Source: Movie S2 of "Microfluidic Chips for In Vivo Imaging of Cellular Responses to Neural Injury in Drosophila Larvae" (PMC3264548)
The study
The authors build microfluidic chips that hold living, unanaesthetised third-instar Drosophila larvae still under the microscope, and use them to film how neurons respond to injury over different time scales.

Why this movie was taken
It is the comparison for a matching film made with the calcium sensor G-CaMP3.0. Here a class IV sensory neuron expresses mCD8-GFP (ppk-Gal4 driving UAS-mCD8-GFP), a membrane-tethered GFP that is not a calcium sensor. The larva is held mechanically in the short-term chip, without CO2. During filming, a pulsed UV laser is used to transect a primary dendritic branch; the moment of the cut is not marked in the information given. Single panel, spinning disk confocal, 63x oil objective. False colour shows GFP intensity (blue low, red high; bar 424 to 1482). The caption gives 5 frames per second (the methods say about 3); the printed clock runs from 0 to about 29.9 s. No length scale is given.

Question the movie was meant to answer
What happens to the GFP signal and to the appearance of the cell body and dendrites when a dendrite is cut?

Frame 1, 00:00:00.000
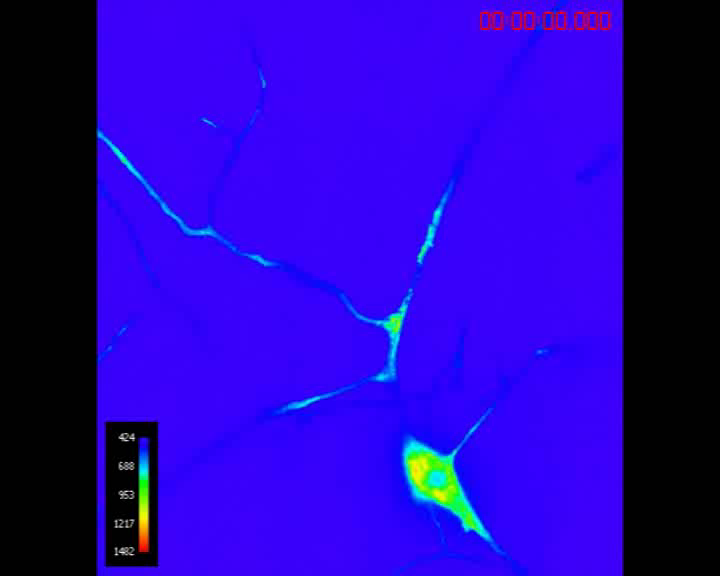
This is a class IV dendritic arborization neuron, a nociceptor whose branched dendrites spread beneath the larval epidermis and detect harsh touch, heat and short-wavelength light; its single axon carries spikes to the ventral nerve cord. The ppk driver makes the cell express mCD8-GFP, which sits in the plasma membrane and in the internal membranes that make and traffic it. The soma therefore shines most strongly in its membrane-rich cytoplasm, around a dimmer round area that is probably the nucleus, while the thin dendrites carry less signal and brighten at a thick branch point.

In other work on this same neuron class, cutting a dendrite raised calcium throughout the soma 4 to 5 fold within 10 to 15 seconds, and the rise needed voltage-gated calcium channels (PMC11379402). G-CaMP would brighten with that calcium; mCD8-GFP should not, so signal changes here would point instead to movement, focus, shape, bleaching or membrane damage.

For now the neuron looks intact: the soma is smooth and tapers into its processes, with no obvious swelling or fragmentation. The main dendrite fades between the soma and its first branches, and other branches fade along their length, most likely because they leave the thin confocal plane, though one frame cannot prove continuity. The tapered process at the opposite end of the soma could be the axon or another dendrite.

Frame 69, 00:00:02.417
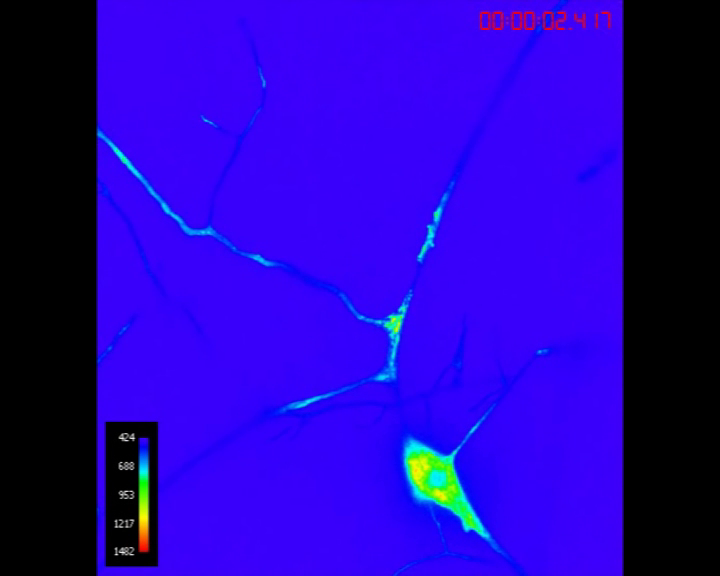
The neuron holds steady over these 2.4 seconds and shows no sign yet of a cut: the soma keeps its outline, dim centre and mCD8-GFP level, and no dendrite breaks, swells or beads. The larva's body-wall muscles also barely shift the cell, so the chip is holding it still. This gives a baseline with little bleaching or drift, though a steady mCD8-GFP signal says nothing about whether the neuron is firing or its calcium is changing.

Fine dendrites near the soma and first branches look more complete, but they sharpen in place along their length rather than extending from their tips, and far faster than dendrites grow, so this is most likely the video image resolving. The faint stretch between the soma and the first branch point persists, consistent with a main dendrite lying out of focus rather than one already severed.

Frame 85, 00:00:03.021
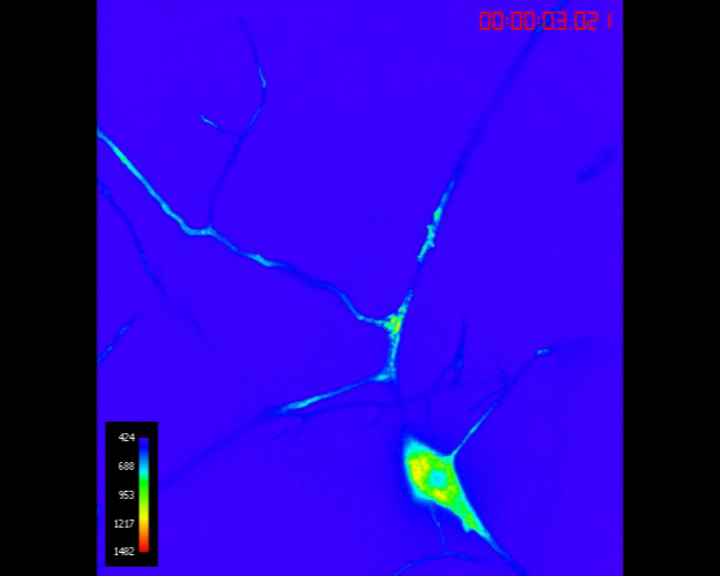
The neuron is still in its uninjured resting state: over these 0.6 seconds the soma keeps its outline, dim centre and mCD8-GFP level, and every dendrite that could be followed before can still be followed, with no new gap, bead or retracting stump. This extends the baseline to about 3 seconds. Either the laser has not yet fired, or any cut made so far lies outside the imaged plane or field.

The steadiness fits the reporter: mCD8-GFP is held in membrane and replaced by trafficking over minutes to hours, so its level should barely move on this time scale, whatever the cell's calcium or firing is doing. The patchy bright membrane at the branch point and along the dendrite beyond it also stays in place, so it is probably a standing feature of this dendrite, such as local membrane folds or accumulated membrane, and not beading set off by injury.

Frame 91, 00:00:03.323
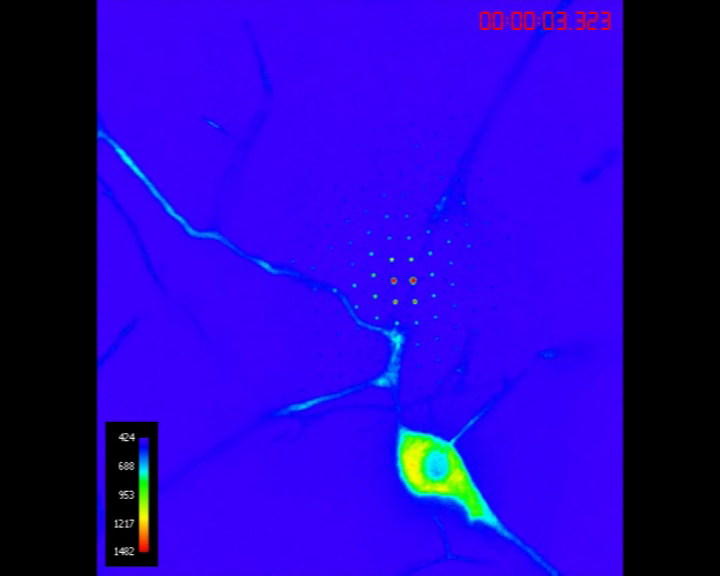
The laser is now hitting the primary dendrite just beyond its thick upper branch point: the lattice of spots centred there is most likely laser light seen through the spinning disk's pinholes, not GFP in the cell. The patchy dendrite stretch beside it has lost nearly all its signal, leaving a blurred remnant farther out. The dendrite is therefore probably being severed here, though defocus could explain part of the loss.

The tissue also jumps. Within 0.3 seconds the branch points move toward the cell body, and the nucleus appears nearly half its present diameter closer to them, so the distance from lower fork to nucleus falls by about 14%. The soma's profile grows by about half and its nucleus widens, while several fine dendrites blur. Swelling that large in so short a time is implausible; a change in depth fits better, from the laser's mechanical kick or a body-wall muscle contraction.

The cytoplasm around the nucleus reads about 15% brighter, but its peak barely rises. Because the nucleus resolves at the same moment, this is most likely a deeper slice through the cell. It shows that movement alone can raise a soma reading without any calcium sensor. The clearer link from soma to fork supports the out-of-focus reading.

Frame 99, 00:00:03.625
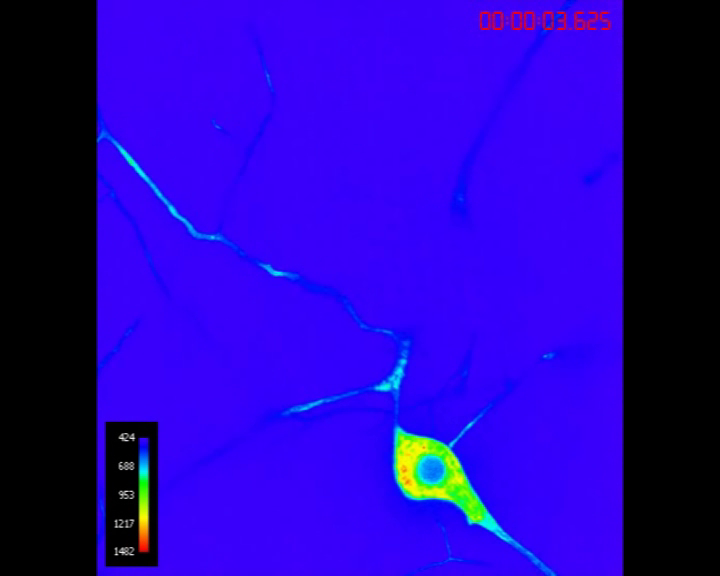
The primary dendrite now appears severed. The laser flash is gone, yet the stretch beyond the upper branch point has not reappeared, even though nearby branches and the soma have come into sharper focus. That makes simple defocus a weaker explanation. The upper branch point has itself lost about two thirds of its mCD8-GFP, probably through bleaching or membrane damage, so the bright proximal stump now starts below it and runs down to the lower fork. The separated distal piece has a blunt end that has shifted sideways. Such movement within 0.3 seconds is more likely passive recoil or tissue displacement than active retraction, and resealing cannot be judged.

Dendrites well away from the wound have also shifted together, so the displacement reaches beyond the cut. The long side dendrite still appears joined to the dimmed branch point.

In the soma, the nucleus looks rounder and darker and the cytoplasm grainier, with brighter spots, probably membrane-rich organelles such as Golgi or endosomes. The cytoplasm around the nucleus is now about a quarter brighter than before the laser. A slice closer to the middle of the cell explains this better than a calcium response, since the nucleus darkens as the cytoplasm brightens and mCD8-GFP does not sense calcium.

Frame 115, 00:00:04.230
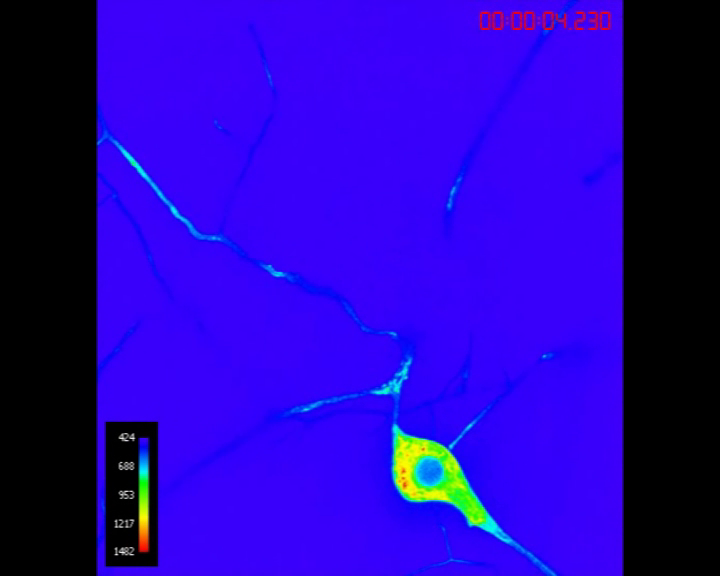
The cut is settling mechanically, and the gap in the primary dendrite persists 0.6 seconds later. The severed distal piece swings back sideways while its blunt end sharpens into a slender, brighter tip with a faint tail toward the wound. It is not yet clearly pulling farther away, which favours tissue relaxation and refocusing over active retraction.

The upper branch point and the tip of the stump lose a little more mCD8-GFP signal, and the membrane below, toward the lower fork, looks more granular. This could be damaged membrane breaking into vesicles or folds, but nearby structures are also shifting in focus, and patchiness here predates the cut. The long side dendrite meets the stump through the dimmed branch point, and that junction is now very faint, so its continuity is less secure.

The fork and the nucleus remain about a fifth closer together than before the laser. That compaction is too sustained for a passing shock wave alone and fits tissue that has contracted or lost tension around the neuron. The soma's outline, nucleus and signal have stopped changing, and its bright spots persist in place, consistent with organelles. A calcium signal would be expected to keep building over seconds, so the quick plateau supports a focus step.

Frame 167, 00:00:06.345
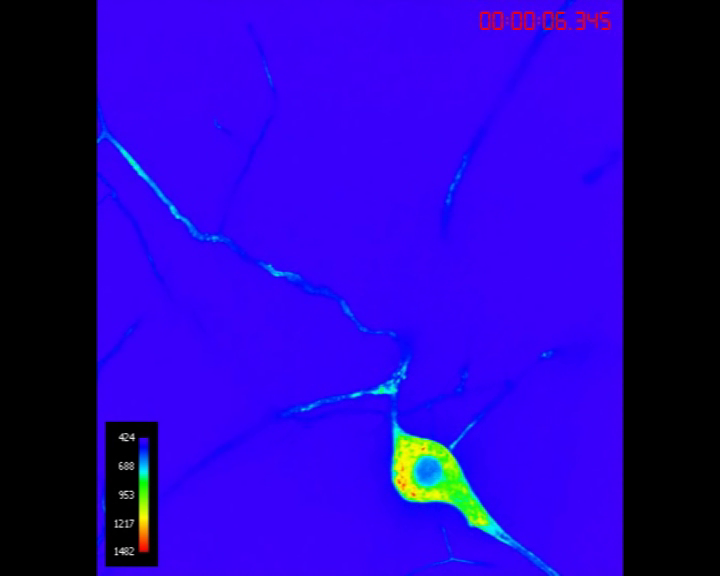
The injured dendrite is reorganising on both sides of the wound. Over about two seconds the stump narrows and dims, and its mCD8-GFP resolves from a ragged sheet into separate spots. The gradual change fits damaged membrane folding or breaking into vesicles better than a mechanical jolt. In other cells, calcium entering a wound drives membrane repair, but neither calcium nor resealing is visible here.

The severed distal piece begins to draw slowly away from the wound: spots along it shift outward by roughly a seventh of a nuclear diameter while dendrites nearby hold still. Its faint tail does not withdraw with them, so this is a small recoil or contraction within the piece rather than a widening of the gap.

Bright membrane also starts to leave the lower fork and appear along the start of the lower side dendrite. This could be membrane or organelles entering the branch, or the branch tilting into focus. The long side dendrite's junction remains faint, so its continuity is unresolved.

The soma keeps its shape, nucleus and overall signal. Its bright spots shift subtly, perhaps through organelle movement or slight refocusing, and it does not brighten further after its initial step.

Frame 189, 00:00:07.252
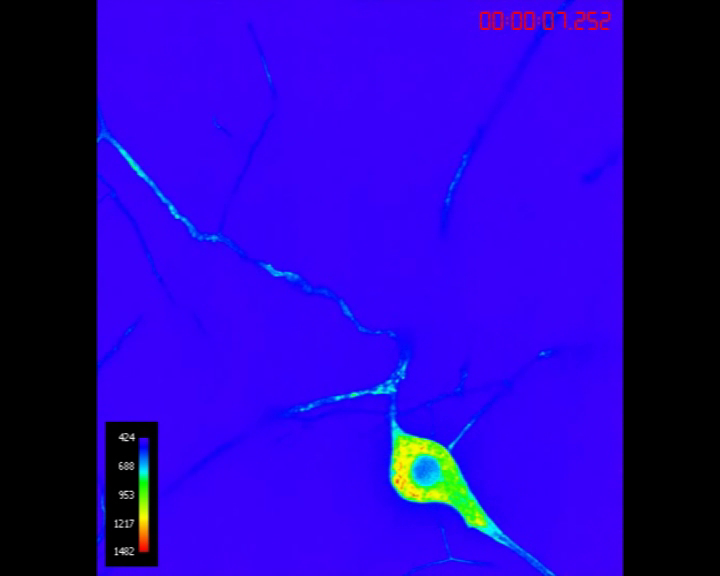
Bright mCD8-GFP spots are now moving outward from the lower fork along its side dendrite, while the stump itself changes little over this 0.9 seconds. The spots advance past fixed marks farther out on the same dendrite, so a simple change in depth does not explain them well. Membrane-rich organelles or folds may be carried along the branch, or pushed into it by contents displaced as the dendrite base shortened; the marker cannot tell these apart. The fork loses brightness as the branch gains it, which is consistent with transfer.

No membrane signal can be seen crossing the gap. A faint remnant of the upper branch point does join the stump to the long side dendrite, but the primary dendrite's path beyond it is no brighter than the surrounding haze. Severance is therefore the simplest reading, although a bleached strand would be invisible.

The soma drifts slightly while the distal piece barely moves, probably slow tissue relaxation. The soma's nucleus is slightly brighter and its cytoplasm slightly dimmer, so there is still no growing, calcium-like rise about four seconds after the laser hit.

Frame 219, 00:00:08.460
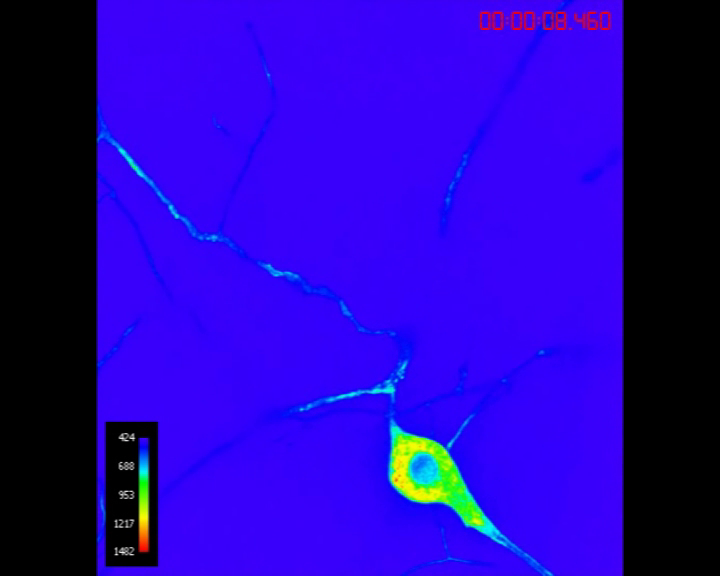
The neuron is quiet at the wound, but the lower side dendrite keeps filling with mCD8-GFP. Its middle stretch brightens over this 1.2 seconds as spots continue outward from the fork, while marks farther along it stay put. Transport of membrane-rich organelles or a flow of contents into the branch would both look like this; a slow tilt could add to the brightening.

The stump keeps its spots, and the gap beyond the faint upper branch point remains empty. The distal piece moves outward only very slightly, with no regrowth or spreading fragmentation.

The soma continues its slow, slight sideways drift, and the small branch beyond it moves the same way. This fits local body-wall tissue relaxing better than the cut dendrite tugging on its own cell body.

The soma's cytoplasm dims slightly, while the nucleus looks brighter in part and some fine branches sharpen. Bleaching alone would not brighten anything, so a small depth shift probably contributes. Five seconds after the laser hit, the soma shows no delayed rise, as expected for a membrane marker that does not sense calcium.

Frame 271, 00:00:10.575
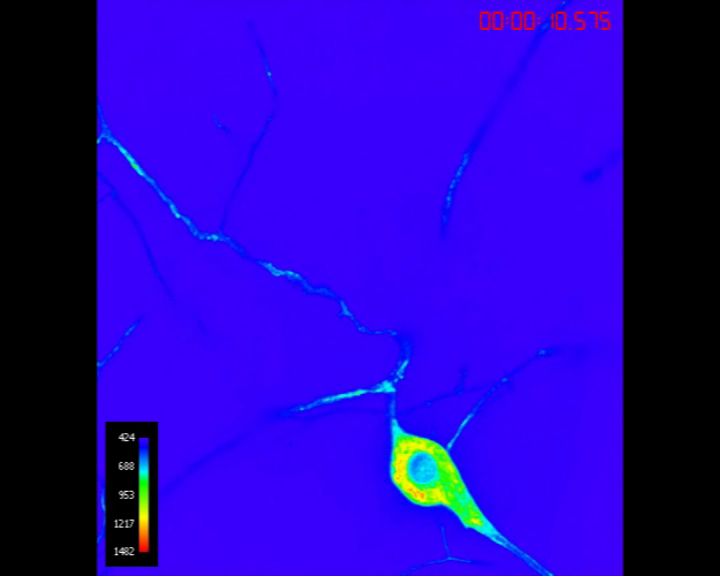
The neuron stays mechanically quiet, with slow changes in the soma, stump and side dendrite over these two seconds. In the soma, the brightest mCD8-GFP spots become fewer on one flank and gather in the cytoplasm on the side facing away from the cut. The nucleus keeps its size but looks less dark, as if some bright cytoplasm above or below it now reaches the image. The confocal plane is probably sectioning a slightly different depth, although Golgi or endosomes could also be moving. The rise is confined to these spots, so it is not a calcium-like response of the whole cell.

The lower side dendrite carries a longer bright stretch, its leading end about two nuclear diameters from the fork, where the outward movement is slowing. Contents may be collecting at this place rather than passing on.

At the wound, the stump's spots look less separate. Resealing or membrane flow could do this, but so could the depth change, which weakens the reading of the spots as vesicles. The gap remains empty, and the distal piece creeps outward only slightly, without spreading fragmentation.

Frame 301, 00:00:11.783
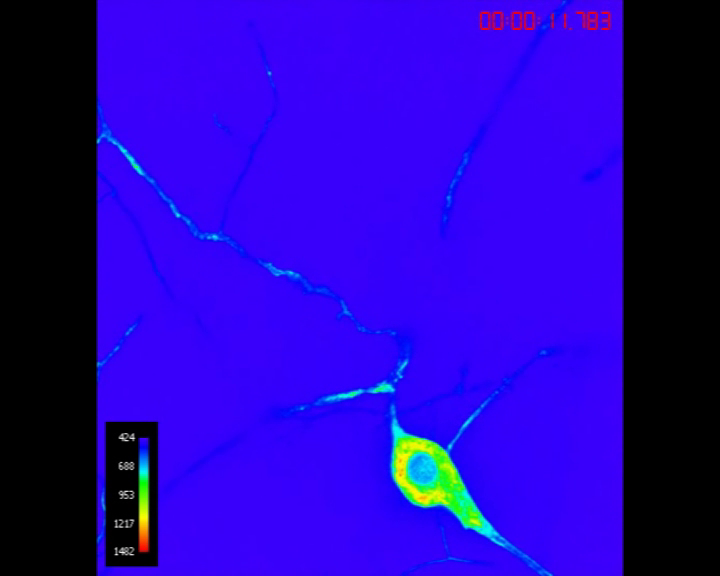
The wounded neuron stays structurally quiet, but its mCD8-GFP signal shifts in opposite directions in different parts of the cell. The lower fork's brightest membrane flares within about 0.3 seconds and stays bright, and another bright front moves out from it into the side dendrite, whose signal continues to grow. The flare alone is too quick for ordinary trafficking and probably means that the fork has come closer to the confocal plane. The continuing outward movement suggests that some contents are also being carried into the branch.

The brightest cytoplasmic spots in the soma become a little fainter while the nucleus keeps its size. Their fading soon after they gathered makes lasting organelle movement less likely than a depth change. A short twig on the long side dendrite becomes clearer in place, more likely by sharpening than by sprouting.

The stump keeps its spots and the gap stays empty. About 8.5 seconds after the laser hit, the soma's signal is slowly falling from the level reached at the cut, with no second rise.

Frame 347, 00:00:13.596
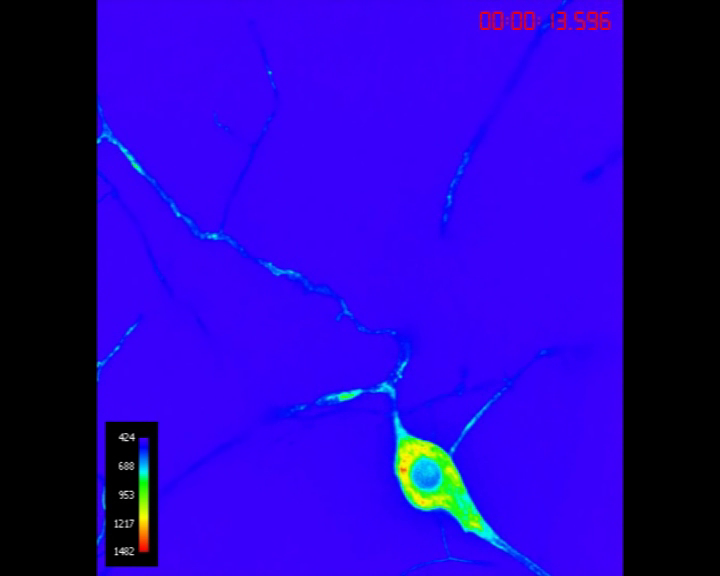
The side dendrite at the lower fork gathers its mCD8-GFP into a spindle-shaped stretch a little way out, while the fork itself dims. The spindle completes several seconds of outward movement: the bright contents draw together over about half a second near 12.5 seconds, leave a thinner neck behind them, and then hold. The branch's total signal barely changes during this step, so it looks like redistribution rather than new membrane. Contents collecting at a narrow or obstructed place are possible, as is a local swelling driven by injury; a final tilt through the confocal plane could make the step look abrupt.

In the last 0.6 seconds, the soma starts to move away from the fork and wound, with its nucleus becoming darker, while stump and distal piece barely move. A small change in body-wall tension, such as a muscle relaxing, would fit. Because fork and soma had been drawn together since the laser hit, this movement begins to restore their earlier spacing. One soma spot brightens on one flank, but ten seconds after the laser hit there is still no delayed whole-cell rise.

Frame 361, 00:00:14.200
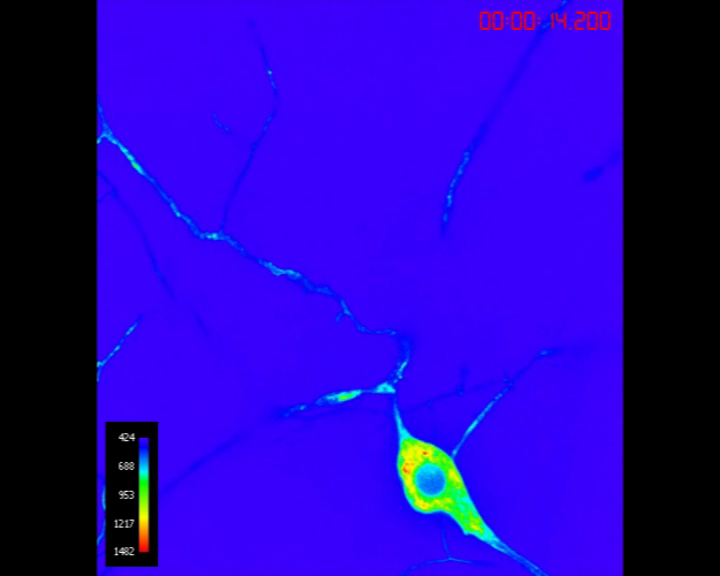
The soma keeps moving away from the wound while the branch point, stump and severed piece stay almost fixed. It travels about a fifth of a nuclear diameter in 0.6 seconds, and the distance from soma to fork grows. That distance fell by about a fifth after the laser hit and is still shorter than before, so the stem dendrite is being drawn back toward its uninjured length rather than overstretched. Release of a body-wall contraction triggered by the injury would explain this, though a slow tilt of the tissue is also possible.

The stem dendrite thins just below the fork, leaving the fork as a sharper wedge. Straightening or tilt out of the confocal plane explains this better than a new break, because faint membrane still links the two.

In the soma, a few mCD8-GFP spots brighten on the side facing the wound, probably organelles entering the plane, while the nucleus darkens and the cytoplasm shows no overall rise. The side dendrite's spindle holds its place and size.

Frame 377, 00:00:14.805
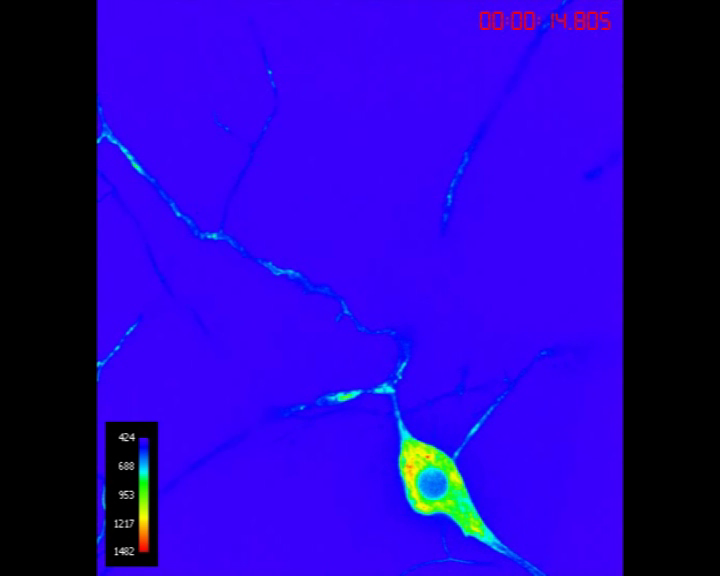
The soma keeps moving away from the wound while the dendrites around it hold still. Its nucleus advances farther along the same path but more slowly than in the previous 0.6 seconds, carrying the base of the neighbouring dendrite with it; the branch point, stump, severed piece and fine fork just beyond the soma scarcely move. The soma therefore seems to slide or tilt relative to the dendritic layer. In other work, integrins anchor class IV dendrites to the extracellular matrix beneath the epidermis (PMC4391025), so a cell body less tightly held there could probably move separately as muscle or internal pressure changes.

The stem dendrite lengthens but stays visibly joined to the fork, and it is still slightly shorter than before the laser, which argues against a new break. The brightest mCD8-GFP spots travel with the soma, as organelles would, and dim a little, probably through a slight depth change. The spindle does not grow, and the soma shows no overall rise about 11.5 seconds after the laser hit.

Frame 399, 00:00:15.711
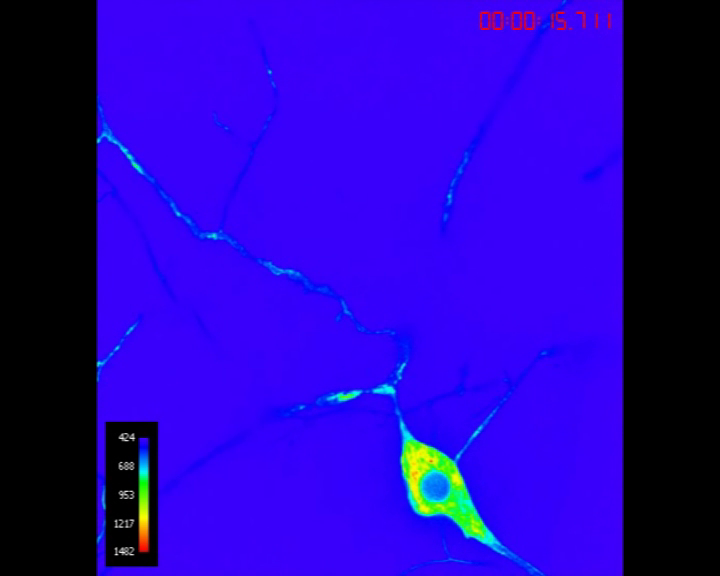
The soma is still moving away from the wound, but it is slowing while the dendritic layer holds. Its nucleus advances by smaller steps and carries the base of the neighbouring dendrite along, yet the branch point, stump, severed piece and fine fork beyond the soma stay put. A quick start followed by gradual slowing is how soft tissue relaxes after a force is released, so an easing body-wall contraction or pressure is likelier than a soma that is actively pulling. Loss of tension in the cut dendrite could also push or pull the soma, but that recoil should begin at once, and this movement became obvious only about ten seconds later.

The stem dendrite, still joined at both ends, approaches its uninjured length, giving way passively between a mobile cell body and a fork that is probably held by its matrix attachments.

The wound, its empty gap and the side dendrite's spindle are unchanged, which weakens progressive swelling. The soma's cytoplasm dims slightly, and about 12.4 seconds after the laser hit there is still no delayed whole-cell rise.

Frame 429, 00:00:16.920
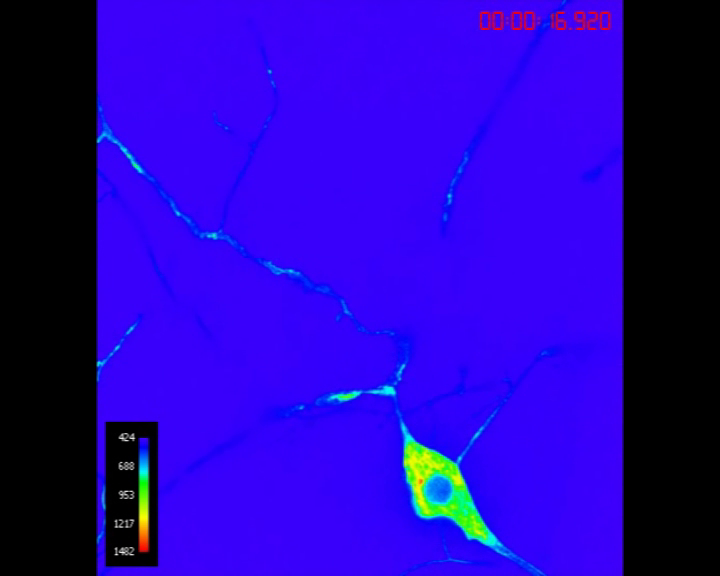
The soma approaches the end of its movement away from the wound, while the dendritic layer stays anchored. The nucleus and the base of the neighbouring dendrite advance together in shrinking steps, but the branch point, stump, severed piece and fine fork beyond the soma hold their places. The distance from soma to fork is now almost exactly what it was before the laser. The shortening after injury was therefore largely reversible over about 13 seconds, as expected if the body wall contracted or was displaced and then relaxed.

In the soma, the bright mCD8-GFP spot nearest the stem dendrite fades, while those on the flank beside the nucleus vary in strength without a clear path. Organelles passing through the confocal plane explain this better than directed transport. The cytoplasm's signal continues its slow fall.

The gap and the spindle do not change, and the stump dims slightly. Two spots near the cut end of the severed piece stand out more than before, which could be early beading or sharper focus. About 13.6 seconds after the laser hit, the soma shows no swelling or delayed rise.

